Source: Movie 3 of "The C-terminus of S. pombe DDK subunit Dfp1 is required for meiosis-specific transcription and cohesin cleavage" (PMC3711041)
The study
The authors examine what the C-terminus of Dfp1, the regulatory subunit of the Hsk1 kinase, does in fission yeast meiosis, comparing a truncation mutant (dfp1-r35) with wild type, rec12Δ (no programmed double strand breaks) and rec8Δ (no meiotic cohesin).

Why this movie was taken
It belongs to a set of six, one per genotype, following one chromosome through live meiosis and spore formation. This one is probably rec12Δ, but the genotype is unsure: the file is numbered s4, and Movie 4 is rec8Δ. h− and h+ cells were mated, then imaged on an agarose pad at 25°C. Yellow is LacI-GFP bound to a lacO array at lys1, near centromere I, on only one of the two homologues; it is overlaid on transmitted light. GFP is a maximum projection of nine z sections 0.5 µm apart. The printed clock runs from about 0:16 to 5:20 h, about 8 min per frame. Scale bar 10 µm.

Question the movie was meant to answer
How does the marked chromosome segregate during meiosis, and what spores form?

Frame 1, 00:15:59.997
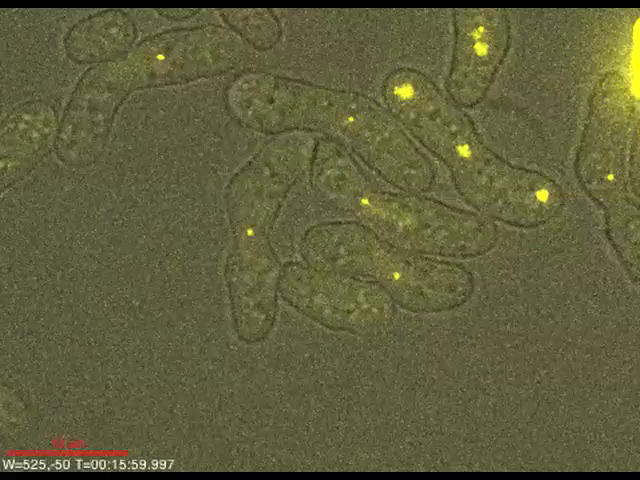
These are fission yeast zygotes, bent or elongated cells made when h− and h+ partners fuse and their nuclei join into one diploid nucleus. Normally that nucleus sweeps back and forth (horsetail movement) while homologues pair and recombine. In meiosis I the homologues part while Rec8 cohesin, protected at the centromeres, keeps sisters together. Meiosis II then splits the sisters, and four spores form inside the zygote.

LacI-GFP marks lys1 near centromere I on one homologue only, so it reports what two sister centromeres do. Sisters kept together should give one dot at one pole in meiosis I and two dots after meiosis II; a split at the first division would mean equational segregation. If this is rec12Δ, homologues lack crossovers and may missegregate, yet sisters should largely stay together. If it is rec8Δ, sisters should often part early.

Most zygotes now hold one compact dot and no spore walls, so their sister loci are unresolved and they have probably not passed meiosis II. In one central zygote a faint elongated haze beside the dot may be unbound LacI-GFP in a stretched, horsetail-like nucleus. Another zygote carries three large bodies about 1.0 to 1.4 µm wide, too big for single arrays. They could be aggregates, or LacI-GFP-filled nuclei of a meiosis already finished, since the wild-type movie shows bodies of similar size in a four-nucleus zygote. I would not count them as loci.

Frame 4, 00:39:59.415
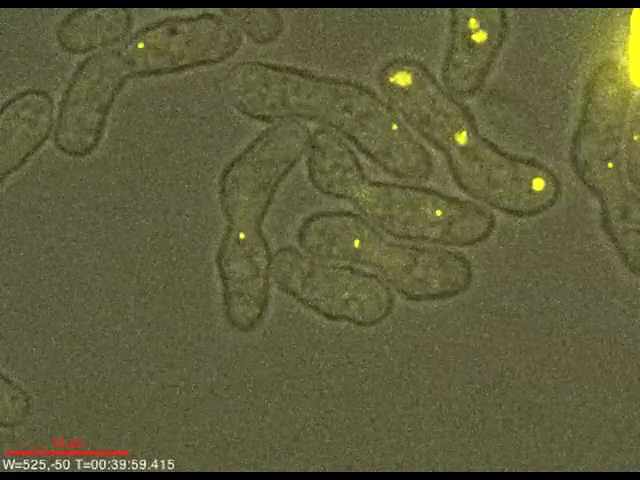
At least three zygotes moved their marked centromere region several micrometres along the cell, each still as one main dot, so the sister centromeres are travelling together. In the uppermost of the three central zygotes the dot ran toward one tip, then partly turned back. That reversal suits horsetail movement, in which dynein pulls the nucleus by its spindle pole body, although 8 min sampling is too sparse to follow the sweeps.

The zygote below it may have entered meiosis I. Its haze of probably unbound LacI-GFP separated into two patches, and the dot, first near one, ended about 6 µm from the fainter patch. If the patches are two nuclei, both sisters went to one pole, a reductional pattern; a stretched horsetail nucleus is still possible. In the lowest zygote the dot crossed early, then slowed.

A second dot beside the zygote at the field edge could be a separated sister, but that cell is cut off. The large bodies stayed put, which suits aggregates and also nuclei that have finished dividing. No spore walls have formed.

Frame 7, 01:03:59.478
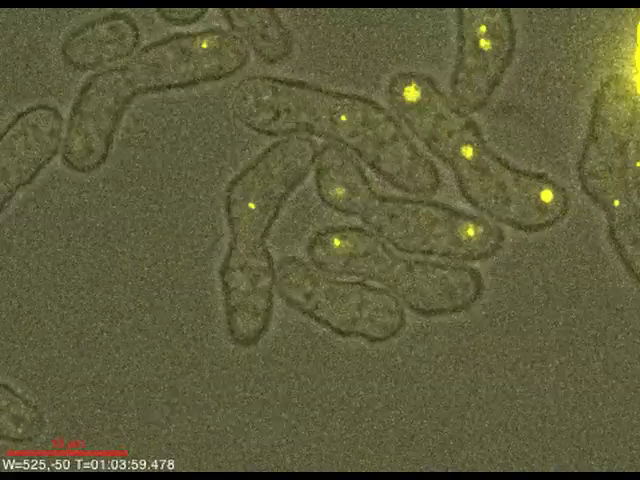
The middle of the three central zygotes has now probably completed meiosis I. Its two LacI-GFP patches, likely free repressor in the nucleoplasm, rounded up near opposite tips about 12 µm apart by 0:56 and stayed there, so a stretched horsetail nucleus is now unlikely. Only one patch contains the bright array signal. That signal looked briefly bilobed at 0:48, then became one main dot, so the sister centromeres probably loosened slightly yet travelled to the same pole. This is the reductional pattern, expected if Rec8 still holds sister centromeres, and it fits rec12Δ better than rec8Δ, though one cell cannot settle genotype.

In the lowest zygote the locus moved to one end and gained a similar halo, but no clear second nucleus is visible. The uppermost zygote's dot swept about 9 µm toward the opposite tip by 0:48, then partly returned, so horsetail movement probably continues there. These zygotes are not synchronous. The extra dot at the field edge appears to lie beyond a cell boundary, weakening its reading as a separated sister.

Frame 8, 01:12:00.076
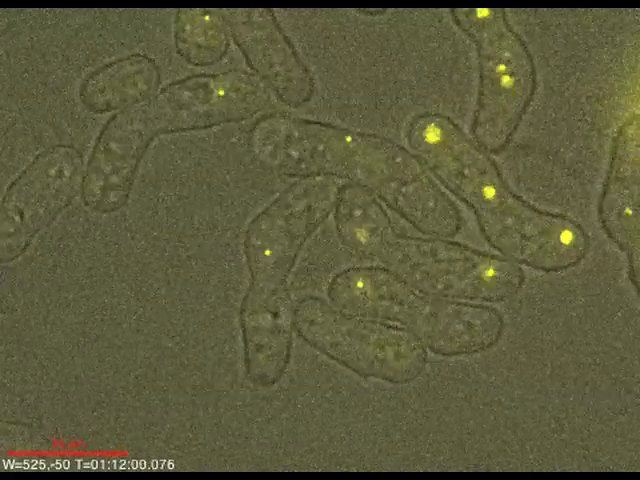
The three central zygotes remain at different stages. The middle one seems to be holding its product of meiosis I: once the whole-field shift is discounted, its two presumed nuclei have barely moved, and LacI-GFP still shows one main dot in only one of them. The sister centromeres therefore remain unresolved, with no visible meiosis II split. Eight quiet minutes after wide separation fit a pause between divisions, which supports the reductional reading. The lowest zygote's locus is similarly still, but without a clear second nucleus its stage is uncertain.

In the uppermost zygote the locus shifted about 2 µm, still as one dot, so its nucleus is probably still mobile, perhaps late in horsetail movement.

At the field edge, one dot now lies about 3 µm from where the nearer dot should be. The other may have left view, so I cannot say which locus this is. The large clumps kept their places in the cells, and no spore walls are visible.

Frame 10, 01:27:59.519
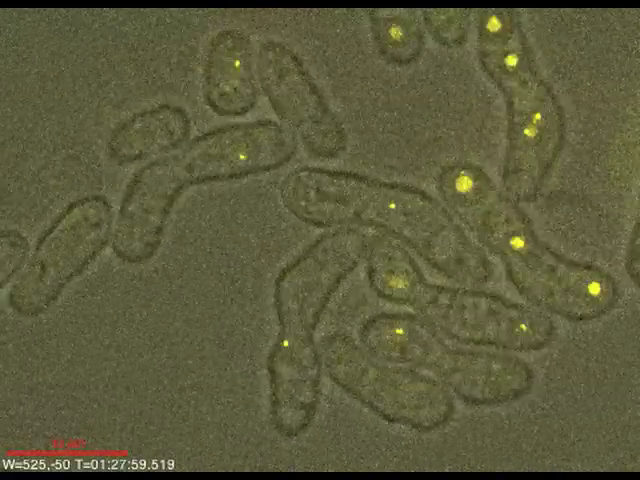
The middle zygote is still in its post-meiosis I state, but the two presumed nuclei now differ. By 1:20 the nucleus holding the marked centromere region had lost most of its LacI-GFP halo, leaving a sharp dot, while the other kept a diffuse patch. In other fission yeast work nucleoplasmic proteins leak out briefly during anaphase II (PMC4735346), but both nuclei should then fade, so focus drift is as likely. The dot now has at most a faint companion, so sister separation in meiosis II is not established.

In the lowest zygote the dot looks slightly widened within a broader halo. The sister loci may be loosening, but one frame is not enough.

The narrow, bent zygote to the left of these moved its locus about 3.8 µm to the neck between its two halves by 1:20, then held it there. It remained one dot, consistent with nuclear movement before division. The bent left zygote, farther along the chain, moved its dot less than 1 µm per frame and keeps its sisters unresolved. The uppermost zygote's locus shifted about 1.5 µm, then slowed. No spore walls are visible.

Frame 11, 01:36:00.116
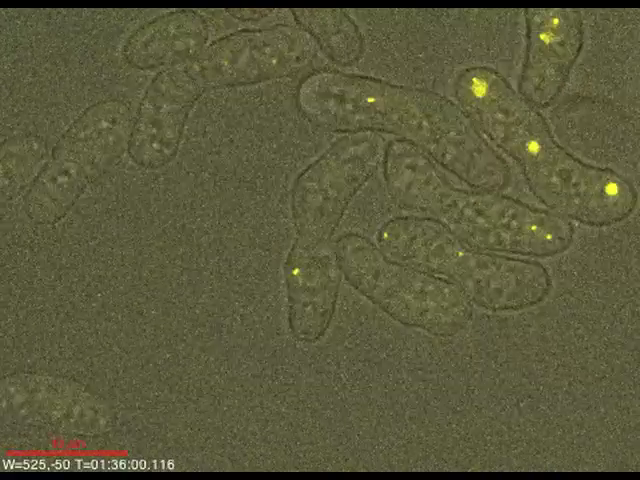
The middle zygote has now probably entered anaphase II. Where one nucleus held a single dot with at most a faint companion, two LacI-GFP dots lie about 1.5 µm apart, as expected when the remaining Rec8 is cleaved and sister centromeres separate. The diffuse LacI-GFP has also gone from the opposite nucleus, so anaphase II leakage of nucleoplasmic protein now looks more likely than before, although focus has changed too. Together sisters first, apart second: this cell follows the normal order.

The lowest zygote went further, its one dot becoming two about 6.5 µm apart on either side of the former position, with its halo lost. The halo loss favours meiosis II, but no second nucleus was ever clear there, so an equational first division remains possible.

The uppermost zygote's locus moved about 3.5 µm toward a tip as one dot, consistent with nuclear movement before division. The bent left zygote's locus dimmed, and a faint possible second dot needs confirmation. No spore walls are evident.

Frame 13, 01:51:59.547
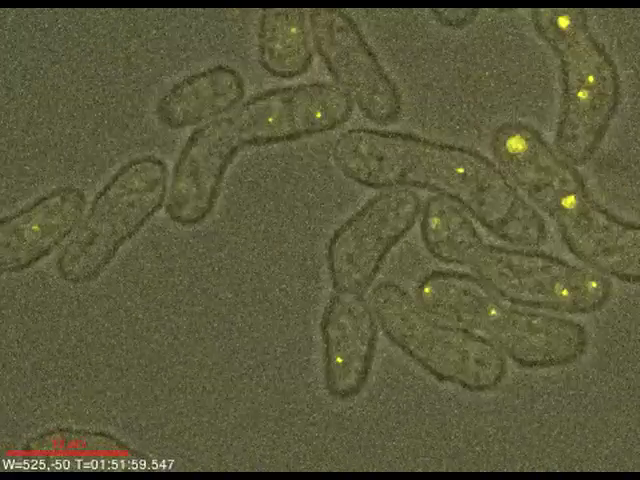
The middle zygote has carried its meiosis II split further. Its two sister loci moved from about 1.3 to 2.9 µm apart in the first 8 min, then stopped separating, suggesting that most of the pulling by the anaphase II spindle is over. A diffuse LacI-GFP patch has returned in the opposite nucleus, with a weak halo near the marked dots. Nuclei probably re-imported free repressor after the second division, although focus also changed.

The bent left zygote's second dot is now confirmed. Its sister centromeres have parted, reaching about 5.4 µm at 1:44 and then closing to 4 µm. I saw no two-nucleus stage beforehand, so this could be meiosis II or an equational first division. In other rec12Δ work, frequent equational division required loss of the cohesin protector Sgo1 as well (PMC8061696), which makes an equational first division less likely, if this is rec12Δ. The lowest zygote's loci hold about 6 µm apart.

The uppermost zygote's locus reversed, moving about 4.5 µm back along the cell as one dot, so its nucleus is still mobile and probably undivided. The narrow, bent zygote carried its single dot about 2.7 µm farther past the neck into the other half, also undivided. No spore walls are visible.

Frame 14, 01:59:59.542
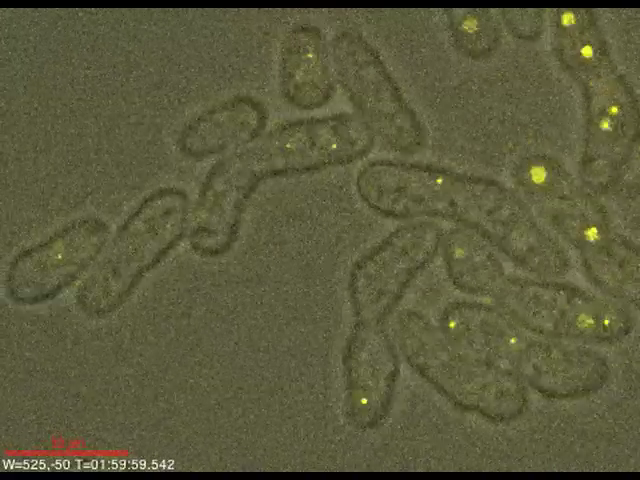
The uppermost zygote is still moving its nucleus, well behind its neighbours. After the whole-field shift is discounted, its locus ran about 4 µm toward the tip away from the zygote with the clumps, still as one dot. A shift this large suits continued horsetail pulling by dynein and keeps the sister centromeres unresolved.

The middle zygote now looks past anaphase II. Its sister loci have come closer, from about 2.5 µm to under 2 µm, with one blurred within a patch of diffuse LacI-GFP. A relaxing spindle and drifting nuclei could explain this, so the earlier split need not have reversed. A new faint patch lies about 4.5 µm from the opposite nucleus. It may be that nucleus's second product, making four nuclei, but it sits near the boundary with the lowest zygote and focus has changed.

Sister loci in the lowest and bent left zygotes stay 4 to 5 µm apart, suggesting that segregation has finished there. No spore walls are evident.

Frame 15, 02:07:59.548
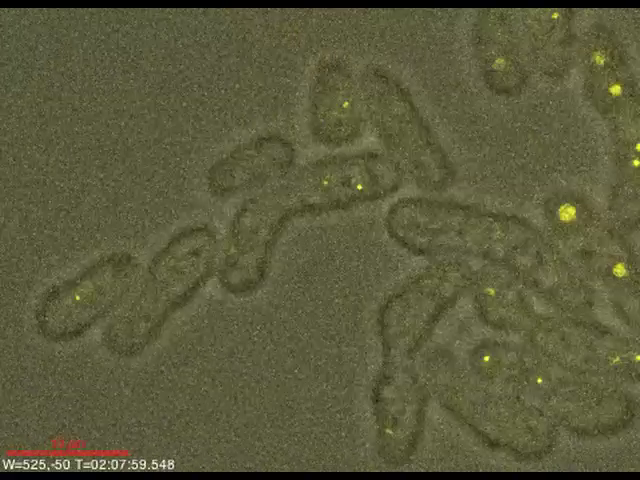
The zygotes that separated their sister centromeres are holding or relaxing that separation, as expected once spindle pulling has ended. After the large whole-field shift is discounted, the bent left zygote's loci are nearer, about 2.8 µm apart instead of 3.6 µm. Probably its spindle has broken down and the nuclei are settling, though a height change in the projection could contribute. The lowest zygote keeps its loci just under 5 µm apart, and the middle zygote's pair has barely changed.

The faint patch I proposed as another nucleus in the middle zygote is no longer evident, which weakens the four-nuclei reading.

The uppermost zygote has lost its sharp dot, leaving at most a weak haze. Its locus may have left the imaged depth during nuclear movement. Because the locus in the narrow, bent cell below also dimmed and the walls changed contrast, focus drift is likelier than a division, so its stage is unknown. No spore walls are evident.

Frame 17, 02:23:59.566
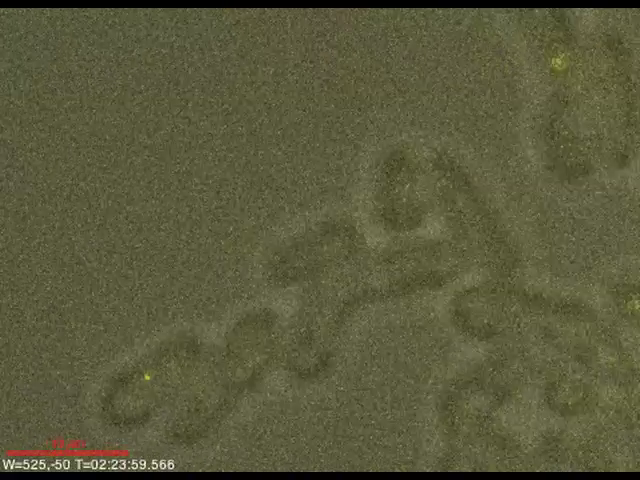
The one locus that can still be followed belongs to the cell at the far left end of the chain. Its LacI-GFP stays a single dot and moves about 1 µm or less within the cell once the whole-field shift is discounted. Its sister centromeres are therefore unresolved, and its nucleus shows neither large sweeps nor a division over these 16 min.

The other cells cannot be staged. The bent left zygote's pair faded to one weak dot by 2:16 and then to nothing, while the loci of the middle and lowest zygotes were almost gone by 2:16. The large clumps dimmed too and the cell walls blurred, so this is focus loss, not array loss or LacI-GFP leakage. It also supports reading the uppermost zygote's earlier disappearance as drift.

Sister segregation in these zygotes rests on the earlier frames. Spore walls could be forming now without being resolvable, so their absence carries no weight here.

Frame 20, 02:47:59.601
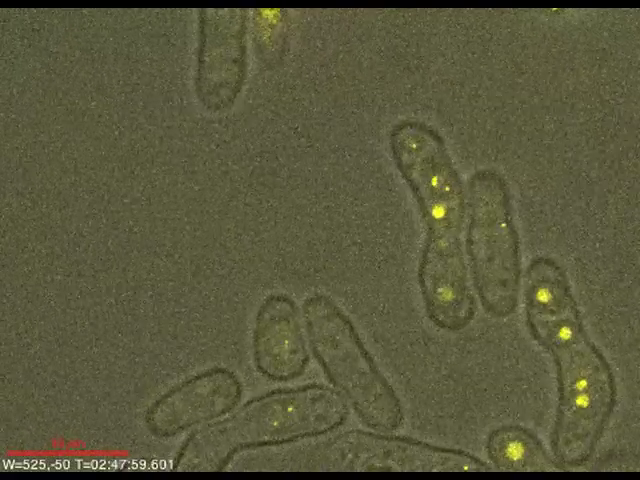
The cells' activity through about 2:40 is unknown, because the focus loss deepened. Sharp detail returns only at 2:48, after refocusing and a large field shift toward the upper end of the group. The cell layout shows which zygotes these are.

The bent left zygote still holds its two LacI-GFP dots, now about 1.6 µm apart instead of 2.9 µm at 2:08. Its sister centromeres remain separate, and their nuclei have probably drifted together since the spindle broke down. The short cell above it has one fine point, so its sister loci are unresolved.

A zygote farther up, mostly outside earlier views, shows several points, a compact body and a diffuse patch. These are too many for two sister loci, so some are probably LacI-GFP-filled nuclei or aggregates. The zygote next to the clump-bearing one is now almost fully in view and holds four compact bodies, two nearly touching. Four bodies along one zygote suit the four nuclei of a finished meiosis, as in the wild-type movie, although aggregates are possible. A blurred dark rim around the second body may be an early spore boundary, but no other spore walls are visible.

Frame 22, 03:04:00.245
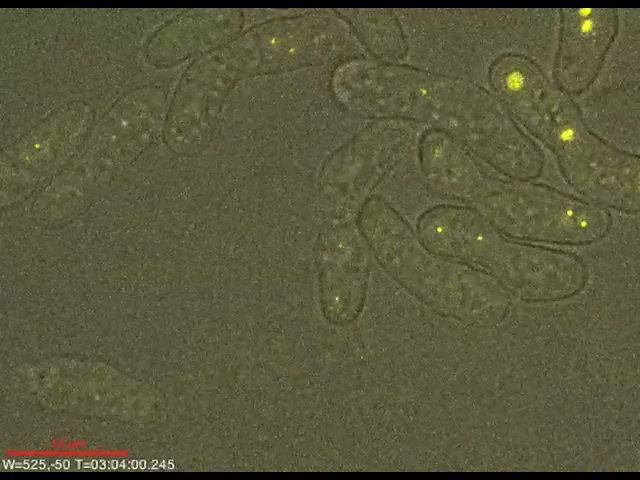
A zygote that has finished both divisions appears to be packaging its nuclei. In the four-body zygote a closed, dark contour about 2.5 µm across surrounds the second body at 2:56, as a forespore boundary around a LacI-GFP-filled nucleus would. I now favour nuclei over aggregates for these bodies.

The earlier-followed central zygotes have come back into view, holding the sister separation reached by about 2:08. The middle zygote still has two LacI-GFP loci about 1.5 µm apart near one tip, with a faint nucleus-like patch about 12 µm away at the other. This supports sisters going to one pole in meiosis I and parting in meiosis II. The lowest zygote's loci lie about 3.4 µm apart instead of just under 5 µm, probably because its nuclei drifted closer after the spindle broke down. The narrow, bent zygote, which had one dot at 2:00, now shows two faint points in its lower half, so its sisters probably parted while focus was lost.

The uppermost zygote still has one dot, so its delay was real and its sister centromeres remain unresolved. If the dot at the field edge at 2:48 was the same locus, it moved about 3.5 µm, so its nucleus is still mobile. No spore walls are visible in these central zygotes.

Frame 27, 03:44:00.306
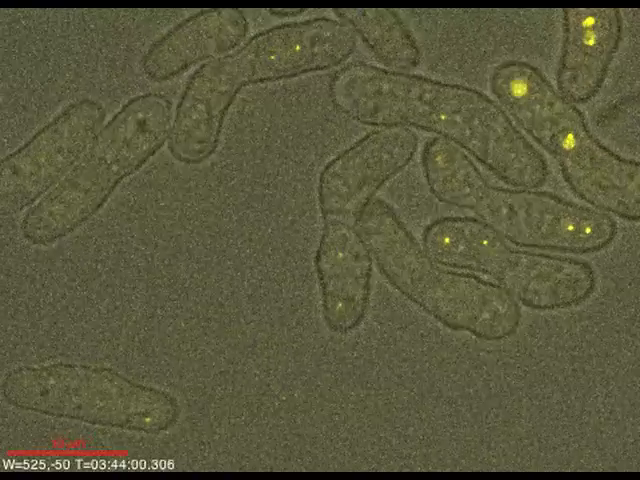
The zygotes that have divided are resting with their sister centromeres apart. In the middle zygote the two LacI-GFP loci hover between 1.5 and 1.9 µm, and in the lowest between 3.0 and 3.7 µm, with no trend. The bent left zygote's pair stays near 2 µm but has turned relative to the cell, probably because the nuclei are drifting now that no spindle holds them. The middle zygote's opposite tip still has a diffuse patch without a sharp dot, consistent with nuclei that did not receive the marked chromosome.

The uppermost zygote is slowing. Its locus moved about 2 µm toward the cell centre, mostly by 3:20, then shifted about 0.5 µm or less as one dot. Horsetail movement may be ending before meiosis I, though a stall is possible.

The narrow, bent zygote keeps its two faint points, about 4.4 µm apart in its lower half, as separated sisters would. A faint oval outline lies around both loci of the bent left zygote at 3:44, perhaps a forming spore boundary.

The unmarked cell below the lowest zygote has lengthened from about 11 µm at 1:04 to 17 µm. Zygotes do not lengthen this way, so it is probably an unmated cell in vegetative growth.

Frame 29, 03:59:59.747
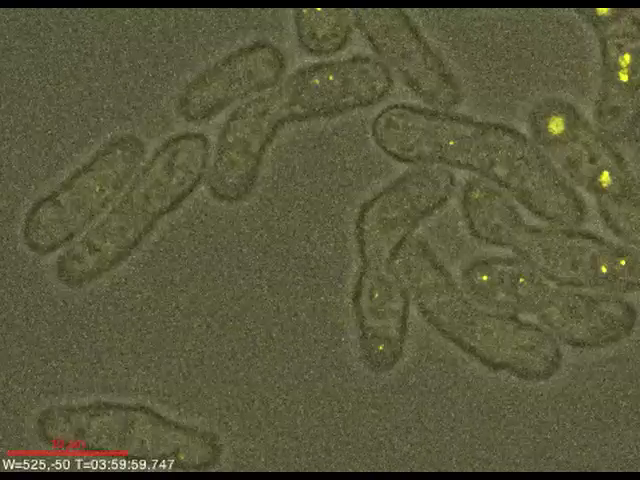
The uppermost zygote is still moving its nucleus, so my reading that horsetail movement was ending was premature. After discounting the whole-field shift, its locus moved about 1 µm by 3:52, then about 3 µm toward the tip away from the zygote with the clumps. It stayed one dot, so the sister centromeres are unresolved. Dynein pulling would explain this reversal, but so late it suggests delayed entry into meiosis I, or a nucleus shifting without progressing.

The divided zygotes keep their sisters apart. The middle pair stays at 1.7 to 1.9 µm and the lowest near 3.1 µm. The bent left zygote's loci drew together from about 2.3 to 1.2 µm, probably because unanchored nuclei drifted or turned in depth.

The narrow, bent zygote's two points persist about 4.3 µm apart, and the lower one is sharper, strengthening the reading of separated sisters, though I did not see them part.

No spore wall is clear, and blurring hides whether the faint oval around the bent left pair persists.

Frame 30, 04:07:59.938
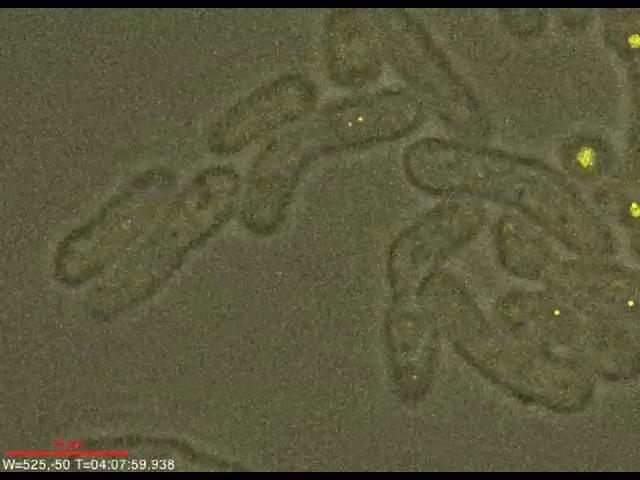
The divided zygotes are still resting, and their sister centromeres show no new movement that I can separate from focus change. Once the large whole-field shift is discounted, the bent left zygote's LacI-GFP loci lie about 1 µm apart, down from 1.2 µm. That small change suits nuclei drifting or turning without a spindle, and does not mean the sisters have rejoined.

The lowest zygote shows only one of its two loci. The remaining one sits where expected and is brighter, while its partner, previously the brighter, has sunk to at most a haze, so tilt or depth explains the loss better than array loss. The middle zygote keeps one locus in place, its sister's expected position now lying outside the view, and the opposite tip keeps its dotless diffuse patch.

The uppermost zygote's locus has vanished without any second dot appearing. Probably it left the imaged depth, so this is not evidence of division.

A rounded dark contour lies inside one tip of the second far-left cell. That cell lengthened from about 13 µm at 2:00 to 17 µm at 3:44, which suits vegetative growth, so a vacuole is likelier than a spore.

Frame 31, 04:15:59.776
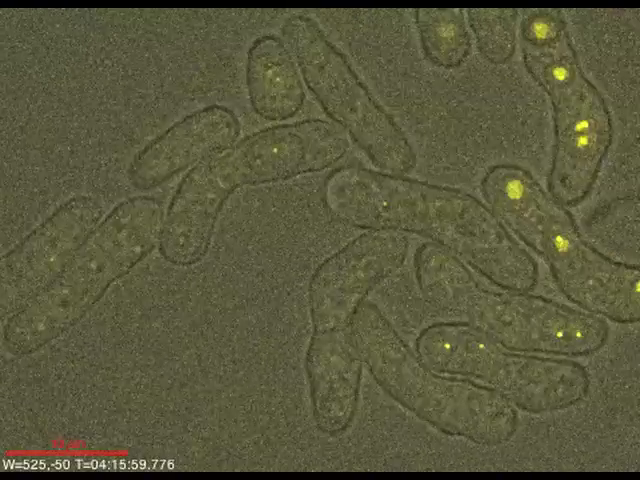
Two zygotes now show contours around their nuclei, so sporulation has probably begun. In the bent left zygote an oval outline encloses its visible LacI-GFP locus. In the four-body zygote, back in view with the arrangement seen at 2:48, a closed contour surrounds the second body and part of one borders the first. A boundary around each body suits LacI-GFP-filled nuclei being enclosed by forespore membranes better than free aggregates.

The other divided zygotes are still resting. The return of both loci in the lowest zygote, now about 2.8 µm apart, confirms that the missing sister had only left the imaged depth. The middle zygote's pair is back in view about 1.6 µm apart, with the dotless diffuse patch still at the opposite tip. Its sister centromeres have therefore stayed apart since the probable meiosis II split, and no spore outline is clear there about 2 h 40 min later.

The bent left zygote's other sister is faint, probably out of focus. The uppermost zygote has a faint point about 1.6 µm farther toward the tip than its last clear position, consistent with the same single locus still moving. The rounded contour in the second far-left cell is gone.

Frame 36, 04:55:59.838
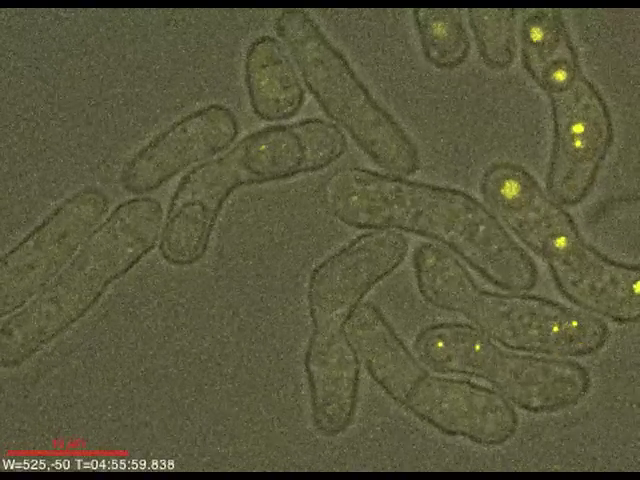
The bent left zygote is building spores. In fission yeast a forespore membrane encloses each meiotic product and wall material is then laid down inside it. An oval outline about 4.8 by 3.6 µm is clear by 4:32, a second lies in the other arm by 4:40 to 4:48, and a rounded third appears at the broad tip, all sharp by 4:56. This is nearly 3 h after its sister centromeres parted. Both LacI-GFP loci, about 1.5 µm apart, lie inside the one oval outline from 4:24, so one large spore may be taking both sisters, unless two spores overlap in depth.

The four-body zygote keeps its closed contour around the second body. In the lowest zygote a rounded contour surrounds the locus nearer the tip at 4:48 to 4:56 and leaves its sister, about 3.2 µm away, outside, so these sisters are probably being packaged apart. The middle zygote keeps its pair about 1.6 µm apart, with a faint third point beside them from 4:32 to 4:48 that may be an aggregate.

The unmarked cell below the lowest zygote has laid a septum across itself by 4:56, so it is dividing mitotically.

The uppermost zygote's locus shifted about 3 µm toward the tip by 4:40 and then faded, its sisters still unresolved.

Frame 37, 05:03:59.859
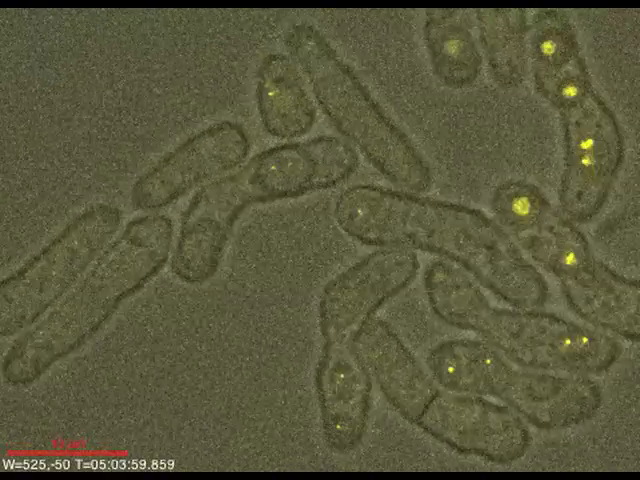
The spores in the bent left zygote are persisting: the oval and the contour in the other arm are still there 8 min later, with the rounded outline at the broad tip beside them. Two faint LacI-GFP points, about 1.5 µm apart, still lie inside the oval. One spore may have enclosed both sister centromeres, which would suggest missegregation or drift of the two nuclei together before packaging, but overlapping spores could look the same in projection.

The septum in the unmarked cell has become thick and dark, so its mitotic division is nearly complete. A curved boundary has returned in the tip of the second far-left cell; as that cell has been lengthening, a vacuole or other internal structure is likelier than a spore.

The middle zygote's sisters stay about 1.5 µm apart and the lowest's 3.2 µm. The narrow, bent zygote's two points are back at about 4.2 µm, supporting separated sisters, and a rounded dark outline now surrounds the upper one, perhaps a spore boundary. The uppermost zygote's locus reappears as one dot near the tip away from the clumps, still unresolved. In the four-body zygote the second body keeps a dark surround, thickened by a focus change.

